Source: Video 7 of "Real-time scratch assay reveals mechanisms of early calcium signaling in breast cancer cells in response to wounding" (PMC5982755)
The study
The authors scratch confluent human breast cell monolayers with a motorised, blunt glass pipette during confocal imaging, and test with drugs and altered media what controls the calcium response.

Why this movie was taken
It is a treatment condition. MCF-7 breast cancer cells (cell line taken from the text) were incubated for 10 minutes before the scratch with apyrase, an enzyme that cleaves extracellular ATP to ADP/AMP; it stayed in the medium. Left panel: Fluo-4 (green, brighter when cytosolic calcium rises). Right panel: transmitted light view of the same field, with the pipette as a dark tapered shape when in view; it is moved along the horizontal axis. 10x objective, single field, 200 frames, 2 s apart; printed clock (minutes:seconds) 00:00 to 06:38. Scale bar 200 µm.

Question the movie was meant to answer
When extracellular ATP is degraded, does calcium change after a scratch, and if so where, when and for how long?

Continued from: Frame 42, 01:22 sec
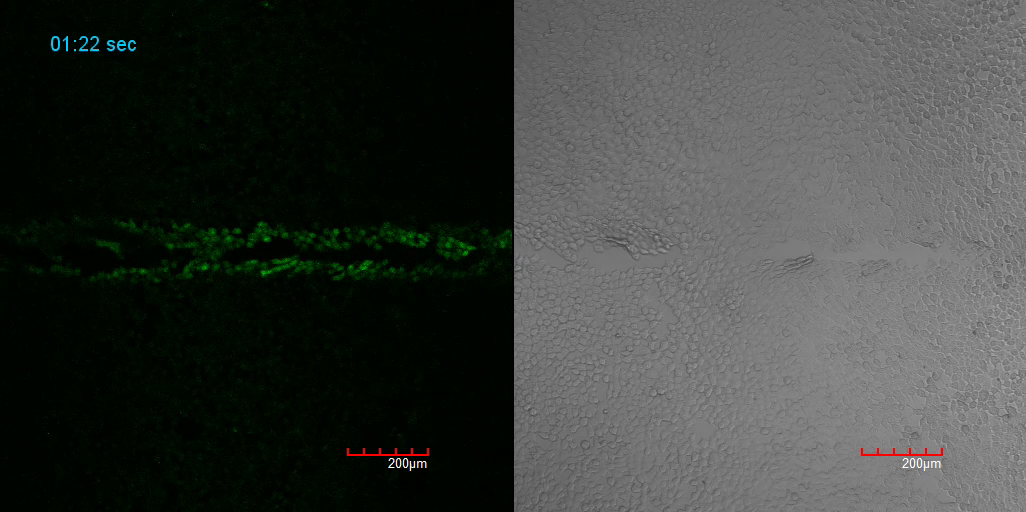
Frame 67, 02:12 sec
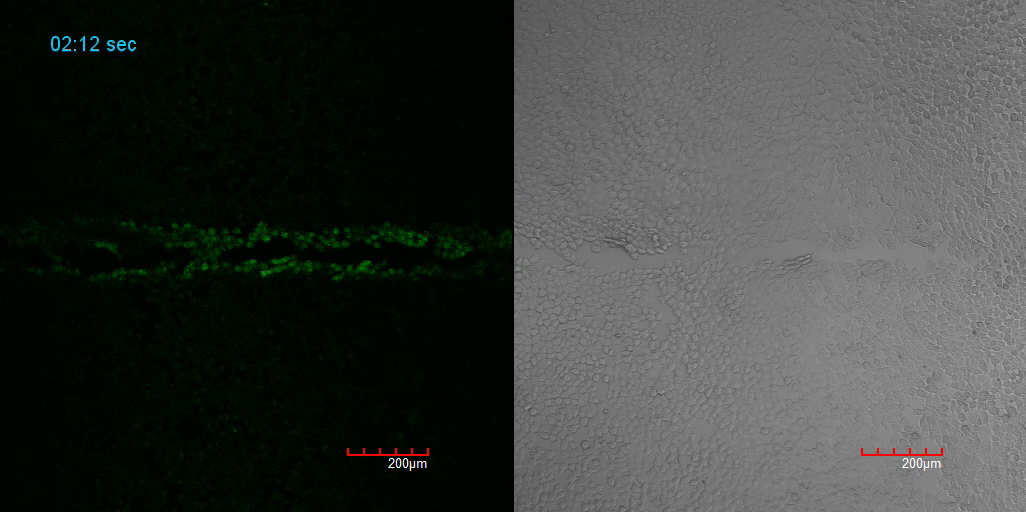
The MCF-7 sheet now relaxes mechanically while its wound cells slowly lose calcium signal. The last pulled strand loosens from a tight, dark bundle towards separate rounded cells, the folds shorten, and the bare gap widens by a few micrometres in several stretches, while cells farther away stay still. Loss of neighbours probably leaves sheet tension unbalanced at the edge; other epithelial sheets also retract within minutes when cells are removed (PMC3167843).

Over these 50 s Fluo-4 dims by about a quarter in largely the same cells, with no new responders, no clear repeat spikes and little further narrowing of the band. The quicker loss of outlying responders is over. The clump left by the last pull dims most, while the folds along the margin remain among the brightest places.

Edge cells have now held raised signal for roughly 90 s or more. Membranes in other cells often reseal within seconds to a minute or so, and cells left open would tend to lose dye. Many of these cells have therefore probably resealed, with store-operated or stretch-activated entry slowing the work of the pumps. Resting cells do not dim, so bleaching is at most a small part of the fade. Distant cells stay at rest, still consistent with apyrase limiting ATP.

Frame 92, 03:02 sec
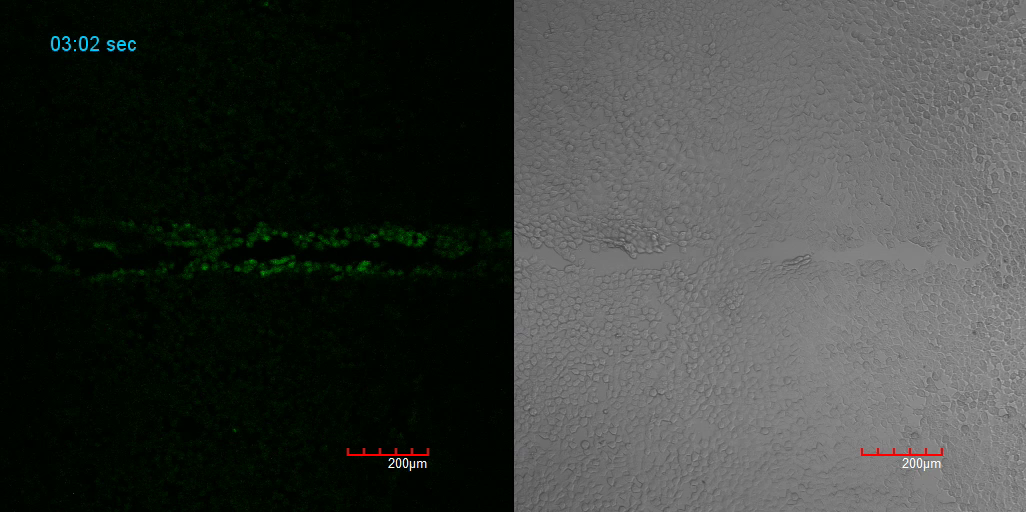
The MCF-7 wound margins draw further apart while their calcium signal keeps falling. The gap widens by about 5 µm in several stretches, and the last pulled strand has become a cluster of rounded cells with its own clear margin. This is recoil, the opposite of closure, and probably reflects tension in the sheet, perhaps with contraction of edge cells whose calcium is still raised.

Over the same 50 s, Fluo-4 fades by about a fifth in almost the same edge cells, with no new responders, no repeat spikes and no outward spread. The fade is uneven: the clump left by the last pull and the thin margin opposite it become faint, while the folds and several neighbouring edge cells dim by only about a tenth. Cells probably differ in how fast they clear calcium, how much still enters, or how much dye they lose. Persistent brightness in once-strained places suits lingering membrane damage or tension-gated entry, although stacked cells there also add signal.

Edge cells therefore remain above the resting sheet about 2.5–3 min after injury, without recruiting distant cells. Sustained calcium at the edge is evidently not enough to launch a wave here, which fits blocked ATP signalling.

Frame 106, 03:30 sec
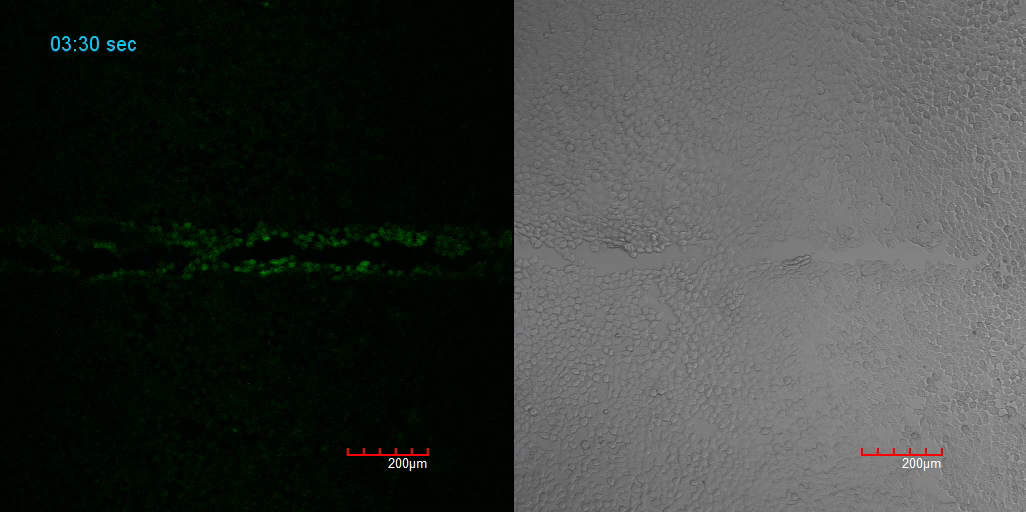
The MCF-7 sheet changes only gradually over these 28 s. Fluo-4 stays raised in the same edge cells but loses about another tenth, close to the fractional rate of the previous 50 s, so the decline has not yet settled to a plateau. Pumps or other removal probably still outpace entry through store-operated or stretch-activated channels. There are no new responders, no repeat spikes and no outward spread.

The cells left bridging the track, between two bare stretches, keep a moderate signal, fading at about the same pace, and remain individually distinct. Glass passed over them about 3 min ago, so the dye they still hold suggests that they survived with largely intact or resealed membranes. Severely damaged cells that still hold some dye could look similar.

Distant cells remain at rest and the response is still long-lasting but confined, consistent with apyrase limiting ATP. The margins recoil only slightly further in this short interval.

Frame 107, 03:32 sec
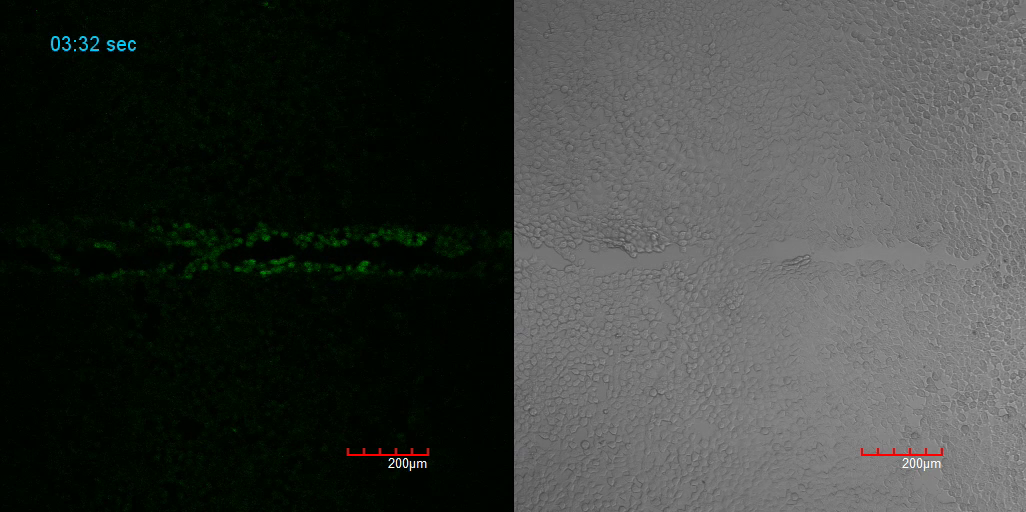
The MCF-7 sheet does not visibly change over these 2 s. The same edge cells and bridging cells hold raised Fluo-4 at the same level, no distant cell joins them, and the folds and wound margins keep their shape in transmitted light.

So short an interval cannot test the slow decline. It does show that no edge cell is firing a fast spike at this moment, which fits calcium entry and removal staying close to balance in each cell rather than repeated bursts of store release. Oscillations slower than a few seconds would not show up here. The confinement of the response is unchanged, so the case for apyrase limiting ATP is neither stronger nor weaker.

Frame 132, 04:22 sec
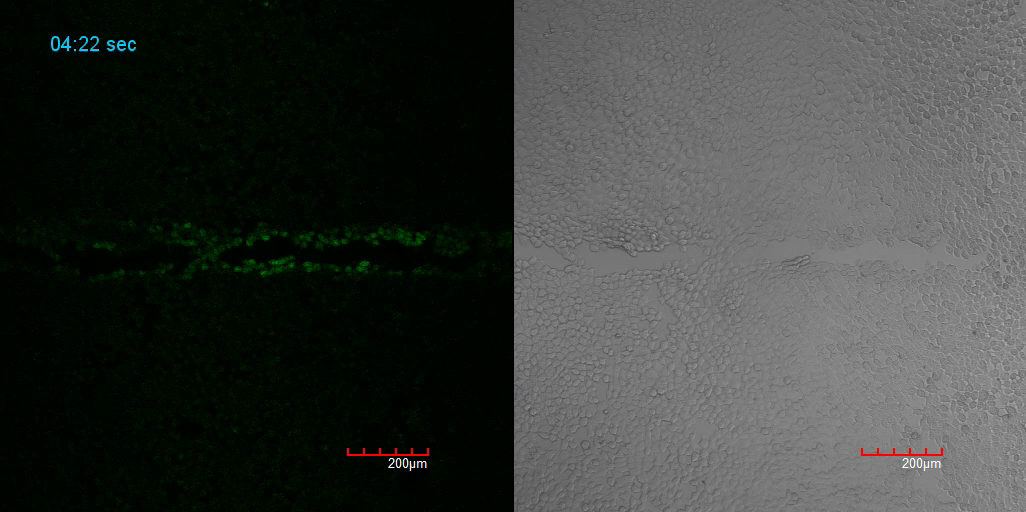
The MCF-7 edge cells are still slowly losing raised calcium signal, while the wound margins keep recoiling. Over 50 s Fluo-4 dims by about 15% in the same margin and bridging cells, a little less in the brightest fold. Removal by pumps probably stays slightly ahead of any remaining entry. Resting cells do not dim, so bleaching cannot account for much of this, though loss of dye from damaged cells could.

No edge cell flashes on and off, which also argues against large oscillations over tens of seconds, the slower kind that the last 2 s interval could not test. Sustained entry or slow clearance fits better than repeated IP3-driven store release.

The bare gap is a few micrometres wider in most stretches, and the folds have shortened again along the line of the scratch, so stored tension is still being released. Nearly 4 min after the glass left, distant cells remain at rest and the response has not spread, still consistent with apyrase limiting ATP. Wound closure has not begun; the edges are moving the other way.

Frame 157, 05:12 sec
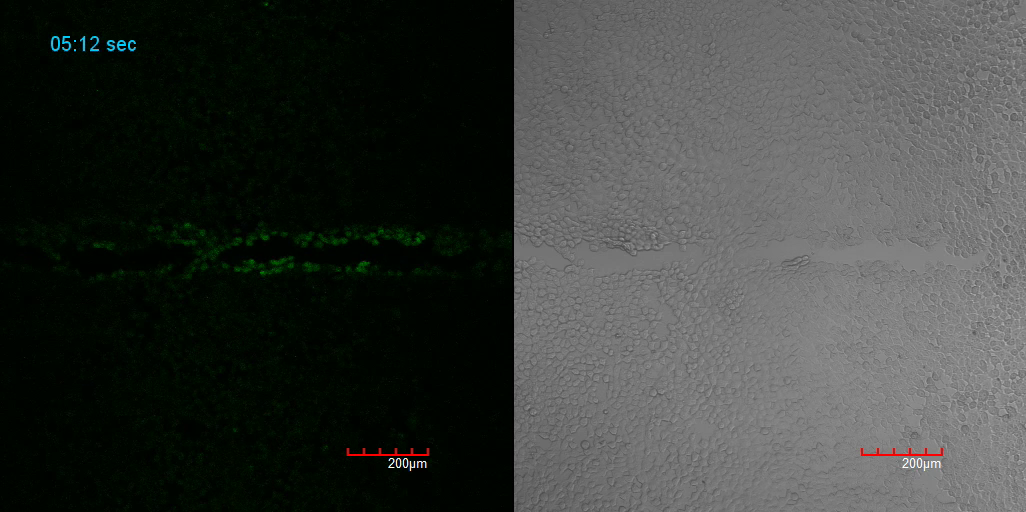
The MCF-7 edge cells continue their very slow decline: over 50 s Fluo-4 dims by roughly 10–15% in the same margin and bridging cells, with no clear spikes and no new responders. Pumps probably remain only slightly ahead of residual entry; dye loss from damaged cells could add to the fade, whereas bleaching is unlikely because resting cells keep their brightness.

The pattern of persistence qualifies my 03:02 link to past strain. One folded stretch is still among the brightest, but cells on the unfolded margin across the gap are nearly as bright, and the dark, compact fold made late in the scratch is now dim. Folding and stacking alone therefore do not set how long calcium stays raised. Cells probably also differ in membrane damage, resealing, store-operated entry or dye retention.

About 5 min after the first injury, calcium signal remains raised at the edge while distant cells stay at rest, consistent with apyrase limiting ATP. The gap widens slightly further as its margins recoil, and no cell moves in to fill it.

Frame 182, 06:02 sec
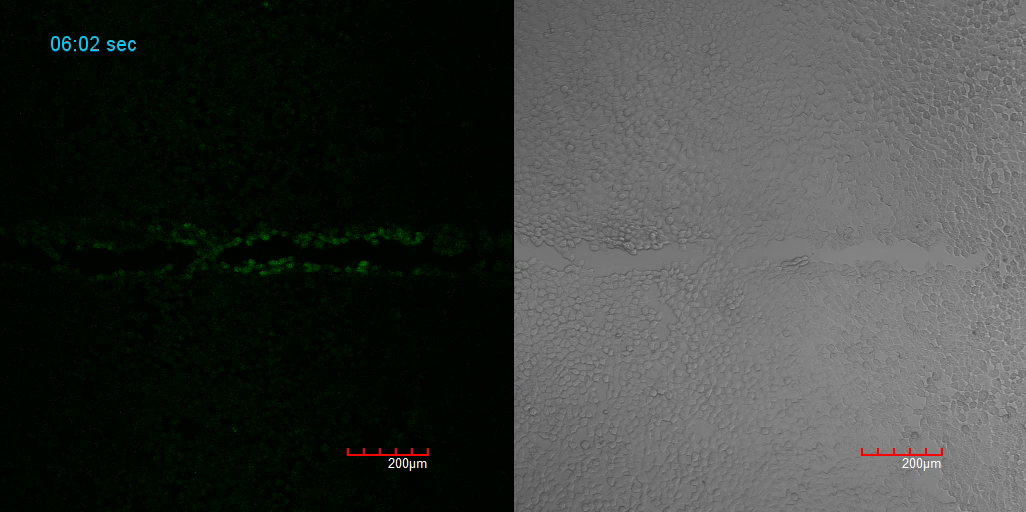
The MCF-7 sheet changes little over these 50 s: the same margin cells keep raised Fluo-4 and lose roughly another 10%, slightly more in the cells bridging the track. Removal probably still runs a little ahead of calcium entry. Dye loss could contribute, but resting cells show no comparable dimming, so bleaching is a poor explanation. No cell flares up, and the brightest edge cells remain individually distinct, so they have kept dye and are probably mostly intact.

The response has thus lasted more than 5.5 min at the edge without reaching distant cells. If this is the apyrase condition, degrading ATP did not abolish the local rise or its long tail. In the study's scratch without external calcium the wave still spreads but the lasting edge signal is lost, so entry from outside, through tears, strained membranes or store-operated channels, is the likely source of the tail here. The missing spread still fits loss of ATP signalling. The margins creep slightly farther apart, more slowly than before.

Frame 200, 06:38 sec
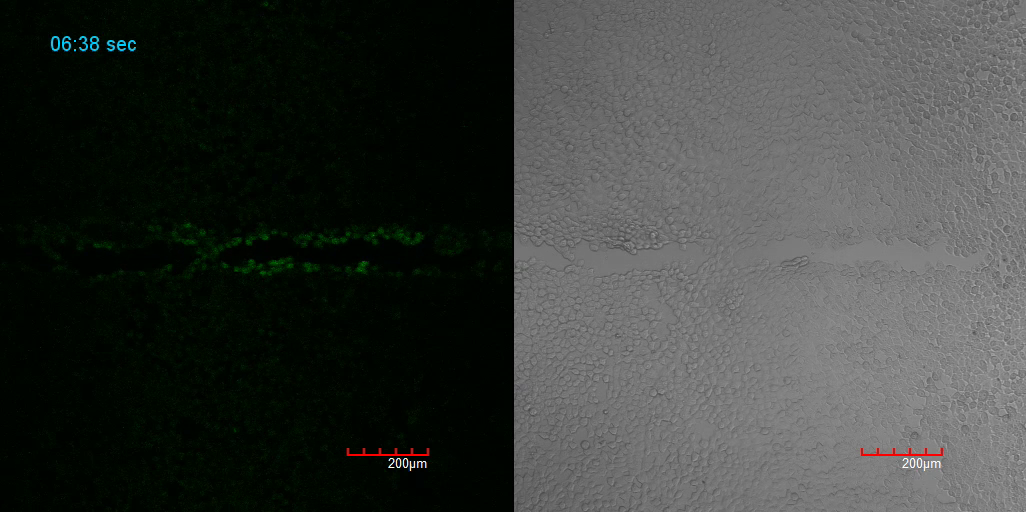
The MCF-7 edge cells are still losing calcium signal very slowly over these last 36 s. The same margin and bridging cells hold raised Fluo-4, but most dim by some 5–10%, the bridging cells included, while part of one margin holds steady. No clear spikes or new responders appear. Entry and removal are therefore close to balance in some cells, with removal still slightly ahead in others.

The movie ends with the response unfinished. Calcium rose within about 2 s where the glass struck and stayed within a few cells of the wound. Outlying responders recovered by about 01:22, whereas some edge cells remain raised more than 6 min after injury, at roughly a third of their 01:22 signal. If apyrase was present, local damage, strain and perhaps store-operated entry can probably sustain edge calcium without lasting extracellular ATP. The missing spread fits lost ATP signalling, since the study's untreated scratch sends a wide wave.

The gap ends wider than when the glass left, by about 10–20 µm in many stretches, and its recoil has almost stopped. Closure has not begun.

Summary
The MCF-7 sheet began at rest, with Fluo-4 near background (00:00). Calcium rose within about 2 s where the glass struck (00:02–00:04), then followed the moving tip at a fixed short lead. This fits a contact or strain trigger, probably calcium entry through torn membranes or stretch-activated channels, perhaps with store release; it does not prove one, because the untreated wave does not outrun the tip either. The signal was often strongest where the sheet was dragged into folds, and it switched margins when the dragging did (00:28–00:32), although stacked cells also add brightness. Neighbours one to three cells out joined over 6–14 s after the tip arrived, then recruitment stopped.

The glass had left by 00:36. Outlying responders were near rest by 01:22, probably because intact cells pumped calcium out, while edge cells faded slowly; some were still raised at 06:38. Resting cells did not dim, so bleaching explains little of this. No wave crossed the sheet. The gap did not close: folds recoiled against the scratch direction and the bare strip widened by about 10–20 µm in many stretches.

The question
Calcium does change. It rises at the glass within about 2 s (00:04, 00:16, 00:32) and stays within a few cells of the wound, in a band about 160–225 µm across at its widest. Outlying cells recover in roughly a minute; some edge cells remain raised beyond 6 min (03:30, 06:38). Distant cells never visibly respond.

The movie answers where and when clearly, and how long only partly, because recording ends before recovery. On its own it cannot show the role of ATP, but the study's untreated scratch does spread, to about 480–830 µm across within roughly a minute, and also keeps a lasting edge signal. Apyrase therefore probably removes the spread and spares the edge response. One recording per condition, unshown enzyme activity and a similarly confined P2Y2-antagonist movie limit this; neighbouring files match their captions, which supports Video 7, but a swap with Video 8 would look alike.

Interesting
1. Recruitment starts and then stops (00:12–00:44). The band grows sideways at roughly 4–8 µm/s, against 10–17 µm/s untreated, and halts within about 100 µm of the contact zone. ATP outliving apyrase near torn cells, apyrase-made ADP or residual tension could explain it; gap junctions are less likely, since MCF-7 cells are described as gap-junction deficient (PMC5548912). I am sure of the delay and the halt. More apyrase, ADP-receptor antagonists or stretch-channel blockers would separate these.

2. Neighbouring edge cells recover at different rates, and past folding does not fully predict which stay bright (05:12). Cells bridging the track, over which the glass passed at about 00:12–00:14, remain in place and moderately raised. Membrane repair, calcium entry or dye retention may differ. The study's calcium-free scratch spreads but loses the lasting edge signal, so outside calcium probably feeds it. Propidium iodide, a ratiometric sensor and store-operated channel blockers would test this.

3. The wound edges draw apart while edge calcium is still raised (01:22–06:02), and distant cells do not move. Stored tension probably drives this, as in other sheets that retract when cells are removed (PMC3167843); calcium-driven actomyosin contraction is a guess. Myosin inhibition, or scratching without outside calcium, would distinguish them.

